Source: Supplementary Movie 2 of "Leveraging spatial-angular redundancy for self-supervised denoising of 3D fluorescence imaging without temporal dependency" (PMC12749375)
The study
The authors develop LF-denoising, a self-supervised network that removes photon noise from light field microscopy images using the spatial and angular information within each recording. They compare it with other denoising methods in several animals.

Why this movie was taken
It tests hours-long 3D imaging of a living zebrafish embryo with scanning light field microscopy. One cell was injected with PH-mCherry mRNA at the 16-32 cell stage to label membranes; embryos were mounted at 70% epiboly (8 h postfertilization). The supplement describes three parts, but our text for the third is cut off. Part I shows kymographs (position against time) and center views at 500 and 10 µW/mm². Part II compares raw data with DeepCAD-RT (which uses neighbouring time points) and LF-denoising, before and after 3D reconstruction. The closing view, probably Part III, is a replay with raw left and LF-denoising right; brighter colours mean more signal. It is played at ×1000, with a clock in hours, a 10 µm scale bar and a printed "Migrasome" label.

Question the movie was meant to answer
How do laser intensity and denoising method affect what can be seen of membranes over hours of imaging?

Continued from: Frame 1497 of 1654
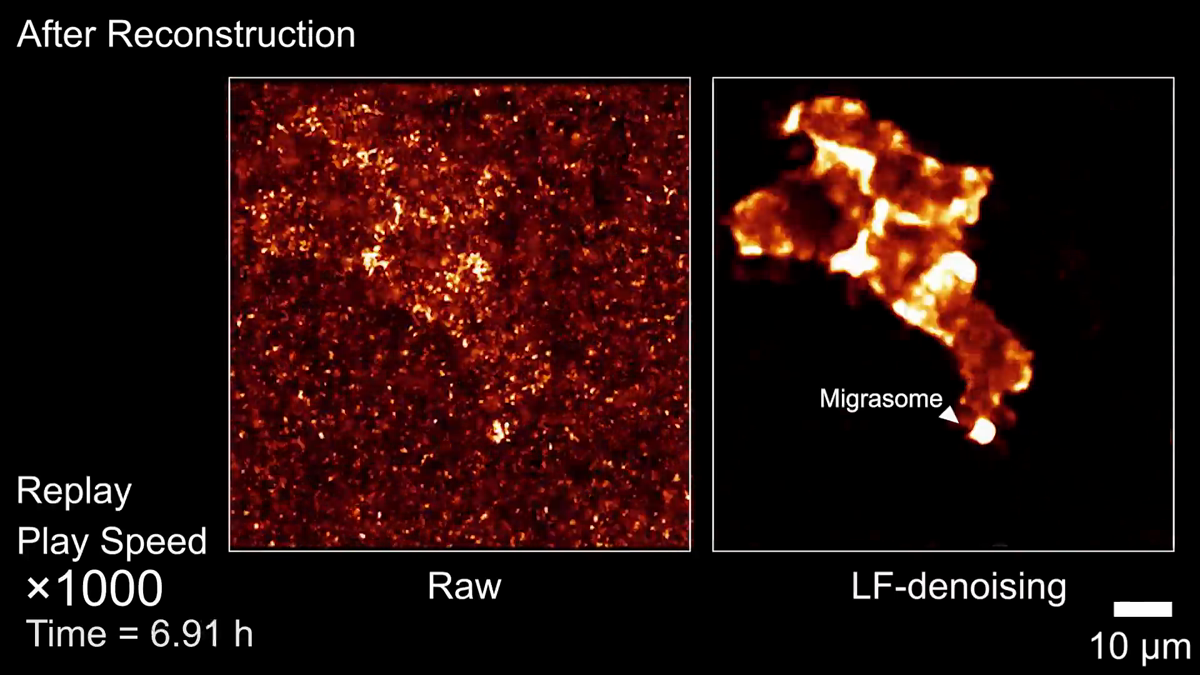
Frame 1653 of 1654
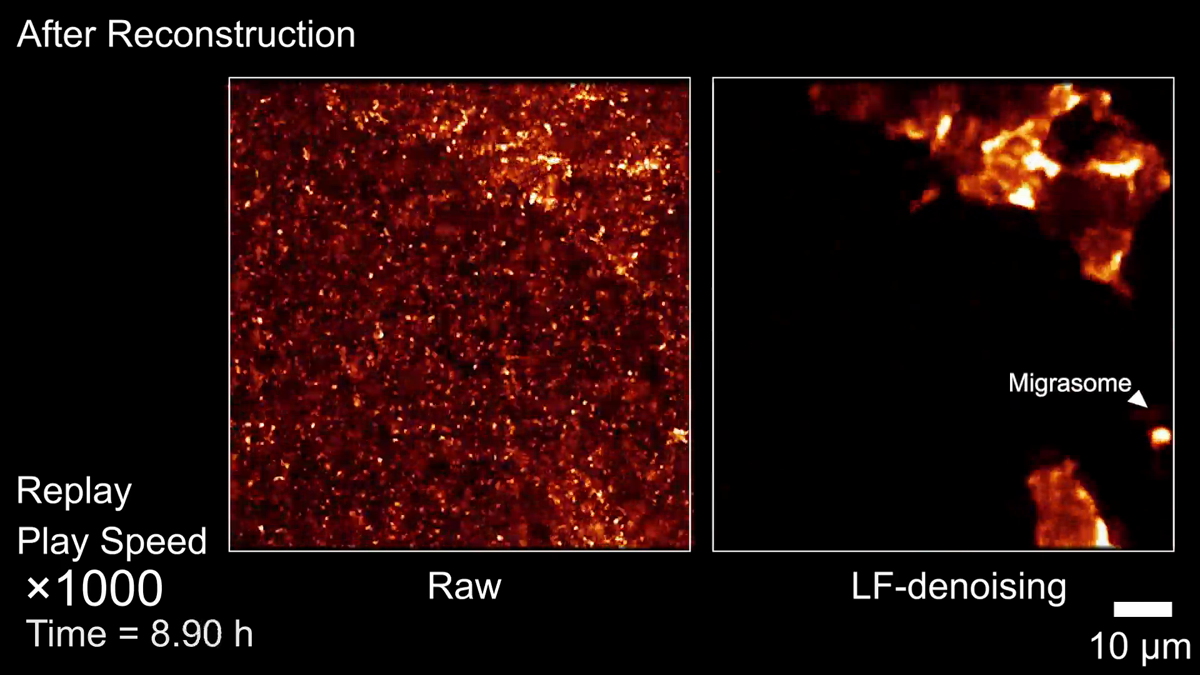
The replay covers the same two hours again and confirms the order: the cell's body moves off first, its rear stretches, and the PH-mCherry-rich vesicle is left behind. Between 6.91 and 7.21 h the trailing part narrows while the knob stays attached; by 7.36 h a thin link joins them, and by 7.55 h it is a tapered tail beside the knob. The rear then separates in steps: roughly 1 µm per minute until about 7.77 h, a pause near a 15 µm gap until 8.0 h, and about 0.2-0.3 µm per minute until 8.6 h, after which the gap stays near 25-30 µm. A quick recoil followed by slow withdrawal fits release of a tensed, probably actomyosin-contracted rear.

A thin extension points toward the vesicle near 8.0 h, and the tail still does so through 8.56 h, so an undetected retraction fibre could persist; a clean break remains unproven. Meanwhile the group's contacts remodel, narrowing to a neck at 7.55 h and broadening by 7.92 h.

The vesicle outlasts separation by more than an hour without visible uptake by the cell entering nearby. Its release is well supported; growth on a fibre, cargo and signalling were not shown, so migrasome identity rests mainly on the authors' label.

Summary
Labelled cells of the zebrafish embryo, mounted in gastrulation, rearrange while keeping contact, and one leaves a membrane vesicle behind. PH-mCherry marks their plasma membranes, and its brightness reflects protein supply, dilution, movement and bleaching. At 500 µW/mm² the cells fade almost completely by 1.17 h, most likely by bleaching. At 10 µW/mm² labelled tissue keeps signal and rearranges through 11.02 h; Part II shows these same cells.

In the enlarged comparison, a lower pair of cells parts, rejoins and remodels its contact from 2.08 to 7.17 h, then probably sheds a small vesicle by 7.55 h. Elsewhere a cell travels roughly 40 µm between 3.35 and 5.97 h. At 6.88 h a cell at the edge of a separate, central group bears a PH-mCherry-rich knob. Its rear thins to a 2-3 µm wide link by 7.4 h, forms a tapered tail by 7.55 h, opens a 15 µm gap by 7.77 h, and leaves the vesicle about 25-30 µm away by 8.60 h; the vesicle persists to 8.90 h. The authors call it a migrasome, but growth on a retraction fibre was not seen, so a shed cell fragment remains possible.

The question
The movie answers this partly. Intensity is the clearer part: frames 109-321 show strong light resolving outlines, then losing them within about an hour, while frames 321-477 show weak light preserving tissue signal but not cell edges. Different cells, high-power saturation and display scaling prevent measuring bleaching rates. The clocks of Parts I and II also disagree by up to about 2 h for the same cell arrangements, so ages and rates are approximate.

For denoising, frames 525-941 show raw data hiding borders and DeepCAD-RT recovering group shape with fixed-pattern artefacts; LF-denoising shows contact seams. After reconstruction, frames 1301-1653 show LF-denoising revealing the tail and vesicle, with matching raw signal at the knob. Without a bright reference of the same cells, fine detail cannot be verified.

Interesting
1. The knob exists before the long tail and shrinks from 4-5 to about 3 µm (6.88-8.90 h). It may be a pinched-off cell rear and not a swelling migrasome. Confidence is moderate, because blur affects size. Image tetraspanin-4 with PH-mCherry from before 6 h, and disrupt tetraspanins.

2. The rear separates in steps: about 1 µm per minute, a pause, then 0.2-0.3. This fits recoil of a contracted rear after its link fails; confidence is moderate. The vesicle does not follow the rear, but its 30 µm sideways drift is shared by other cells and dots, so anchoring to neighbours is unproven. Label neighbours and fibronectin, image myosin, and test laser cutting or integrin inhibition.

3. Other cells also draw out or shed membrane: a second cell trails a process nearly 30 µm long at 7.47 h, retracts it by 7.8 h and leaves only a dim remnant, and isolated dots persist for about an hour. Most long tails may be retracted, with few leaving a lasting vesicle. Confidence in the events is good, in the ratio low. Track all tails and vesicles in 3D with a migrasome marker.

